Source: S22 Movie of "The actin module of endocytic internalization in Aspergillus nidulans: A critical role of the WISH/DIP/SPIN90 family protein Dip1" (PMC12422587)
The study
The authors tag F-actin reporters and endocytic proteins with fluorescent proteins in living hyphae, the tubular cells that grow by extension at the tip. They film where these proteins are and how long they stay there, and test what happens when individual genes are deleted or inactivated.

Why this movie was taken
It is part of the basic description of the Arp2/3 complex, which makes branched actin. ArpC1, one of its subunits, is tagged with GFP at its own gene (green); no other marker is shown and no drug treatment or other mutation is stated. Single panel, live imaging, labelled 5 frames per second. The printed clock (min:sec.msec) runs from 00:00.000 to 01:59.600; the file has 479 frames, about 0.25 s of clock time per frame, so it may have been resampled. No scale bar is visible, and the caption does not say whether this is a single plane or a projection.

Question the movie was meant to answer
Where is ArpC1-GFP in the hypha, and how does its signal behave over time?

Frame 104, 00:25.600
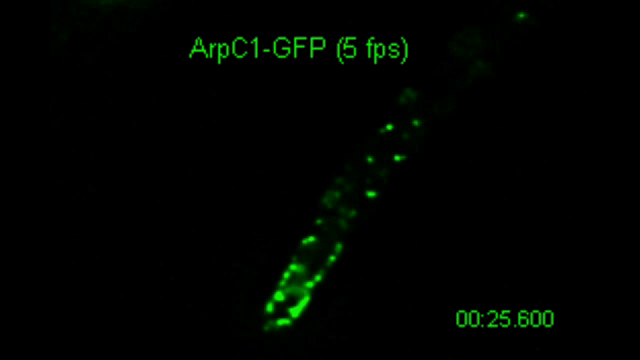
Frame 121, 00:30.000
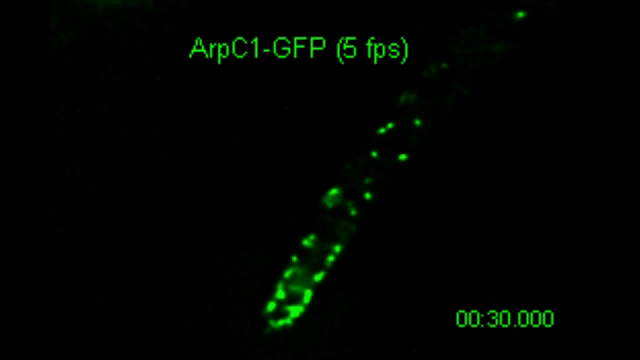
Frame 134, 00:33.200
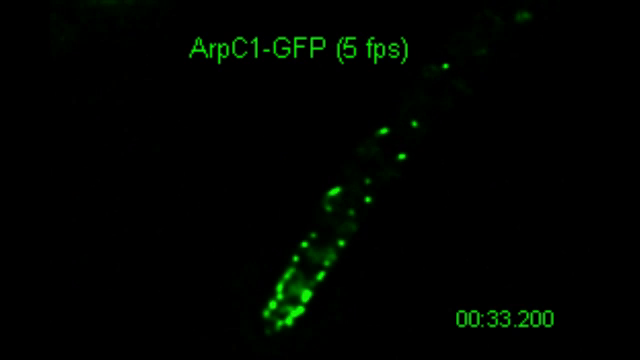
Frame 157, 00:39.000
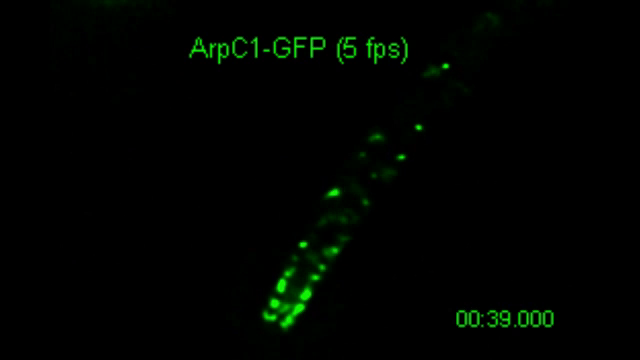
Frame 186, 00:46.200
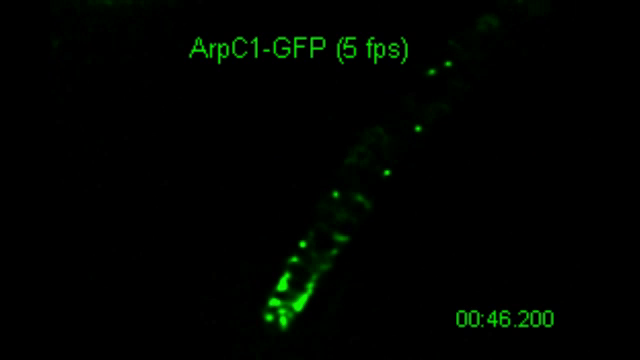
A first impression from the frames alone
Far-from-tip Arp2/3 sites form a long-lived class, holding ArpC1 for about 20-40 s at nearly fixed positions. Seen: the isolated site singled out in the notes (about 78 s to the end) is not unique. In the sheets, one flank position far back is occupied in most views from about 24 to 65 s, a second from about 46 to 68 s, and a third from about 57 to 85 s. A farther one is present from about 33 to 51 s, and a late pair from 105 s to the end. Bright sites behind the collar had a median of about 13 s, and known actin patches last roughly 10-20 s. Inference: lifetime may rise with distance from the tip, through slower disassembly, stalled internalization under turgor, less cargo or fewer coat and severing factors, or a different Arp2/3 structure. Replacement at the same place between sampled views is not excluded, and isolated sites are easier to follow.

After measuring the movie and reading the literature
Late-born Arp2/3 patches last longer, not distant ones
In this film of one fungal hypha, long-lived spots of the branched-actin machinery far from the tip are real but not a special distant class: spots born after 40 s often outlast 20 s (24 of 38) while earlier ones seldom do (6 of 26), wherever they sit, perhaps because the cell is harmed by the imaging light, which was not tested.

The cause of what follows could not be tested, and the one other movie of equal length (S5, Lifeact) does not show it: 1 of 104 early and 3 of 209 late tracks outlast 20 s.

The first reader saw Arp2/3 sites far behind the collar holding ArpC1 for 20-40 s, and proposed a long-lived distal class. Long stays exist. One site is occupied from 76.5 s to the end (at least 43 s, nearly immobile, one rise); others last 28, 26 and 20 s. The late pair is only known to exceed 17 s. The site at 24-65 s begins with an arriving spot and shifts, so it is probably not a single cycle.

A distal class is not supported. In 64 tracks with a visible onset, residence does not change with distance (rho -0.01; log-rank z=-0.94). Most far sites born early behave like ordinary patches, static for about 10 s, then jiggling and vanishing by 13-17 s, though 3 of 16 born before 40 s exceeded 20 s. What matters is time of birth: 6 of 26 tracks born before 40 s outlast 20 s, against 24 of 38 later. Far from the tip this is 3 of 16 against 9 of 16; nearer it is 3 of 10 against 15 of 22, which is not significant alone. Removing tracks with intensity dips leaves 4 of 24 against 22 of 36, and permutation corrected for the choice of split gives P 0.001-0.007. The effect also survives correction of display gain. The static phase lengthens; the rise of ArpC1 does not. A weaker test, uncensored static time against onset, gave only P=0.07.

The likeliest cause is illumination: Methods say hyphae are usually photo-damaged after 2-2.5 minutes of such filming. This is inference. Membrane tension is another candidate, since it lengthens fimbrin patches in fission yeast protoplasts (PMC9045820).

The paper gives ArpC1 13.9 +/- 1.9 s (Fig 10D) and 14.4 +/- 2.7 s (Fig 12C), with no value above about 20 s, from well-separated patches away from the collar. These match the early part of this movie. In what I opened it relates residence to neither distance nor filming time. In vrp1-deleted cells Lifeact patches last about 26 s without a motile phase; here most late patches still move.

Limits: one hypha, saturated spots, the collar too crowded to track, and a tracker that underestimates Lifeact times. Practical lesson: late patches in this movie should not be pooled with early ones.

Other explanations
A. A distinct long-lived class far from the tip (first reader). For: s=299 is clean and >=43 s; 3/16 early far tracks exceed 20 s. Against: no distance effect in 64 tracks or within late tracks; static phase >15 s in 0/16 early far tracks; late near tracks are long too (15/22). Coat and fimbrin co-imaging and bleaching of single sites cannot be done here. About 7%.
B. The cell slows for another reason (membrane tension, osmotic or nutrient drift). For: raised tension lengthens fimbrin patches by about 25-85% in fission yeast protoplasts. Against: no treatment stated; untested. About 20%.
C. Merging of successive events. For: s=204, s=230 and probably s=258; static phase often ends in ambiguous wiggles. Against: removing dip-containing tracks strengthens the effect (z=3.81 total, 4.23 static). Saturation could still hide shallow dips. As sole cause about 10%.
D. Rising display gain or clock error. Against: effect survives gain correction; listed clock times are evenly spaced; no repeated frames. About 3%.
E. Chance drift in one cell. Permutation P 0.001-0.007, but tracks in one cell are not fully independent. About 5%.

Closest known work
Nearest, opened: PMC12422587 (the source): ArpC1 at 13.9 and 14.4 s in patches away from the collar, a photodamage limit of 2-2.5 min, and long patches (about 26 s) only in mutants such as vrp1 deletion. Left over: the doubling within a single untreated movie, not plotted there. PMC9045820 (opened at passages): raised membrane tension lengthens fimbrin patches in fission yeast protoplasts; same direction, different organism, marker and cause. PMC12069525 (opened at passages): Trichoderma patches with static then motile phases in apical and subapical cells; no lifetime by distance in the passages. PMC3365027 (opened at passages): Neurospora collar, laser kept low against phototoxicity; no lifetimes in the passages. PMC10620154 and PMC6977972: abstracts only (light prolongs mitosis in human cells; patch proteins about 20 s in fission yeast). Six searches made; none gave actin patches lengthening under illumination.

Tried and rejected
First axis fit was contaminated by overlaid text; its distance bins and kymograph were discarded and redone. In a check, without requiring a visible onset, the crowded band 0-60 px gave the longest median (19 s) and the farthest band 14 s: no rise with distance. Rise time vs onset: no effect. Static phase of uncensored tracks vs onset: rho 0.24, P=0.07. The 40 s split was chosen after seeing kymographs, so split-corrected permutations were run. One comparison run failed for memory, repeated in a check. Positive control: in S17 the tracker gives 21.8-27.6 s for fimA::Tn341 and 7.6-8.0 s for wild type. It underestimates Lifeact in S5 (7-8 s vs the published 13.7 s), so S5 is a weaker negative and absolute values cannot be compared across movies.

